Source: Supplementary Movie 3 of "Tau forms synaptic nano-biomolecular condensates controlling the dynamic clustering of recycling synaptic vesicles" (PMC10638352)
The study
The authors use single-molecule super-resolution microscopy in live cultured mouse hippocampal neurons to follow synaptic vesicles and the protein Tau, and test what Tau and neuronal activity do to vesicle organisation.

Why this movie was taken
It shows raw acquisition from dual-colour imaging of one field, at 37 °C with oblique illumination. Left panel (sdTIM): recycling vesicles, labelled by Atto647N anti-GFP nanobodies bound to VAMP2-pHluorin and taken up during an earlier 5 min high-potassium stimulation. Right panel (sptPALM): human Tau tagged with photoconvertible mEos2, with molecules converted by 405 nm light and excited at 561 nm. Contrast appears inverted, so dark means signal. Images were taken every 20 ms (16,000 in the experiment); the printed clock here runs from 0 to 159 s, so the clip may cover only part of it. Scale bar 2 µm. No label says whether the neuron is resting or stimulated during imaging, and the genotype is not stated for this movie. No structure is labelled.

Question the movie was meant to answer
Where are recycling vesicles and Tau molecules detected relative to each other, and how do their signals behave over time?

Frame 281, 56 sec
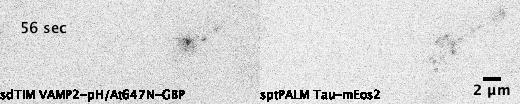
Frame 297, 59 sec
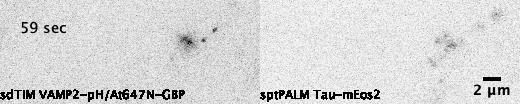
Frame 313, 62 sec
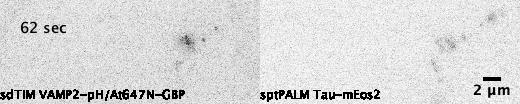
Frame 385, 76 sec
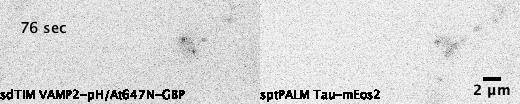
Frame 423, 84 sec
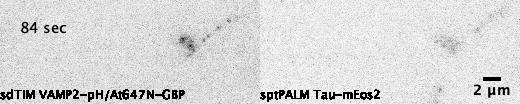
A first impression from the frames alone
Long-lived Tau spots run past parked recycled vesicles without moving them. Seen: Tau spots travel 1 to 2 µm along the axon at about 0.2 to 1 µm per second (52-54 s, 81-84 s). One can be followed from about 104 to 159 s, with a pause from 115 to 135 s, and it crosses an occupied vesicle stop at 138-139 s. The vesicles stay in place. Known: single Tau molecules normally stay on a microtubule for very short times, and a single mEos2 seldom emits for tens of seconds. Inference: the spots are probably groups of Tau, such as a small condensate or Tau on an organelle, moving independently of the vesicles. If so, particles like these should be separated from freely diffusing Tau in mobility analysis.

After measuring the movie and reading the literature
Steady Tau spots shuttle past parked synaptic vesicles
In one nerve fibre, small spots labelled for the protein Tau slide back and forth, one of them for up to about 55 seconds without a visible gap, and in the two crossings that could be counted a parked synaptic vesicle was not dragged along, although both vesicle signals dropped about 0.6 to 2 seconds later.

Two limits come first. This is one neuron in one movie, with no Tau-free control, organelle marker or raw 20 ms data. And although vesicles were not dragged in 2 of 2 counted crossings, both vesicle signals dropped within 0.6-2.2 s afterwards.

Single Tau molecules usually touch a microtubule for tens of milliseconds and hop away. The Tau channel here also shows something steadier. Kymographs along the axon show thin Tau lines wandering smoothly in and out while recycling vesicles mostly form flat lines. The clearest spot runs inward about 2 µm, pauses for about 20 s, runs out and turns twice more. Its peak speed is about 0.4 µm/s; other runs reach 0.4-0.55, not 1 µm/s. A second spot meets it at 113-115 s, so its identity is secure for 44 s and probable for 55 s. A less secure chain in a second neurite oscillates similarly.

The long spot is above background in 140 of 140 sampled frames; the same tracker on four empty paths is below it in 77-96%. It loses about 3% of brightness in 55 s. This argues against a chain of unrelated molecules. It does not settle what the spot is. Simulation disfavours ten or fewer renewing emitters with on-times of 0.4-10 s, but allows a larger or fast-blinking group. One stable emitter or an autofluorescent organelle also remains. I favour a Tau-bearing particle, about 55%, because run speeds match earlier Tau-particle work. Condensate identity is untested.

At the 70 s crossing the vesicle shifted -0.025 µm along Tau's direction, within its control range. At 138-139 s the other stayed within about 20 nm, then halved, and the remainder sat about 0.2 µm inward, opposite to Tau; the site stayed occupied. Over nine vesicle endings Tau proximity was near chance, a coarse test. Drag was not seen; an effect on vesicle release or signal is not excluded.

The source shows the dual-colour experiment as merged maps without time (Fig. 6) and axonal Tau nanoclusters as fixed regions lasting about 20-25 s (Fig. 4, S7). Figs 5 and S5 give only short-lag mobility. I found no directed motion or crossings in what I examined. A paused steady particle could enter that analysis as a cluster; this is inference from one pause, testable on the deposited trajectories.

Motile Tau particles are known (PMC3684773). What is added is their passage by individual recycling vesicles, on two events, and gap-free persistence of one spot.

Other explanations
1. Sequential unrelated Tau molecules, about one at a time: simulated with N = 1-3, no-dark-frame chance is 0-0.19 and steady brightness together with it is rarer; motion is also smooth. About 3%.
2. One freely diffusing Tau: single-Tau dwells are about 60 ms or less and filament-associated mEos3.2 trajectories about 0.3 s. Against: 44-55 s duration, superdiffusion. About 2%.
3. One unusually photostable emitter on a cargo: for, steadiness and mostly similar brightness (590-930; detection threshold biases this). Against: mEos2 should bleach under the 561 nm setting used for bleaching (endurance is established knowledge). About 15%.
4. Autofluorescent or contaminant organelle in the 561 channel: for, constancy, stop-go motion; no Tau-free control exists. Against: several spots confined to Tau-rich processes. About 20%.
5. Moving swelling with diffuse Tau or green leak: axon haze only 4-5 grey levels above background; spot near PSF size. About 5%.
6. Stage drift: vesicles stay parked in the simultaneous channel. A sharpness drop occurs in both channels, near the vesicle losses at about 104 s, so a focus change may shape the record there.
7. Tau passage releases or extinguishes vesicles: for, 2 of 2 crossed vesicles dimmed within 0.6-2.2 s. Against: over nine vesicle endings local Tau percentile is 0.61 against 0.50±0.10, a coarse test. Two events chosen after seeing them cannot decide; not excluded.

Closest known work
Nearest: PMC3684773 (opened). GFP-tagged Tau particles move in cultured cortical axons at 0.33-0.41 µm/s between pauses. Same: discrete motile Tau particles, speed, pauses. Left as new here: simultaneous single recycling vesicles (2 crossings, no drag) and gap-free persistence in an sptPALM channel.
PMC10638352 (source, opened): axonal Tau nanoclusters treated as places, not movers.
PMC9205779 (opened): single-Tau kiss-and-hop, short dwell.
PMC10863257 (opened): Tau-mEos3.2 in N2a cells, filament trajectories about 0.3 s.
PMC13619133 (opened in passages): Tau envelopes and lysosome transport.
PMC7578807 (opened in passages): recycling vesicles move by actin in about 1 µm bouts, not mainly on microtubules; no Tau in the passages read.

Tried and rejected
Rejected: sequential unrelated molecules, averaged or duplicated frames, stage drift, diffuse Tau or green leak, tracker artefact (four background paths). Vesicle-dye bleed-through rejected for 143-159 s only; 104-114 s is not clean. My first-draft argument that steadiness excludes a Tau group was withdrawn after simulation. Not excluded: Tau passage affecting vesicles. Upper and lower neurite synchrony: r = 0.29 over 104-138 s, autocorrelated, not interpreted. The 52-56 s trace failed.

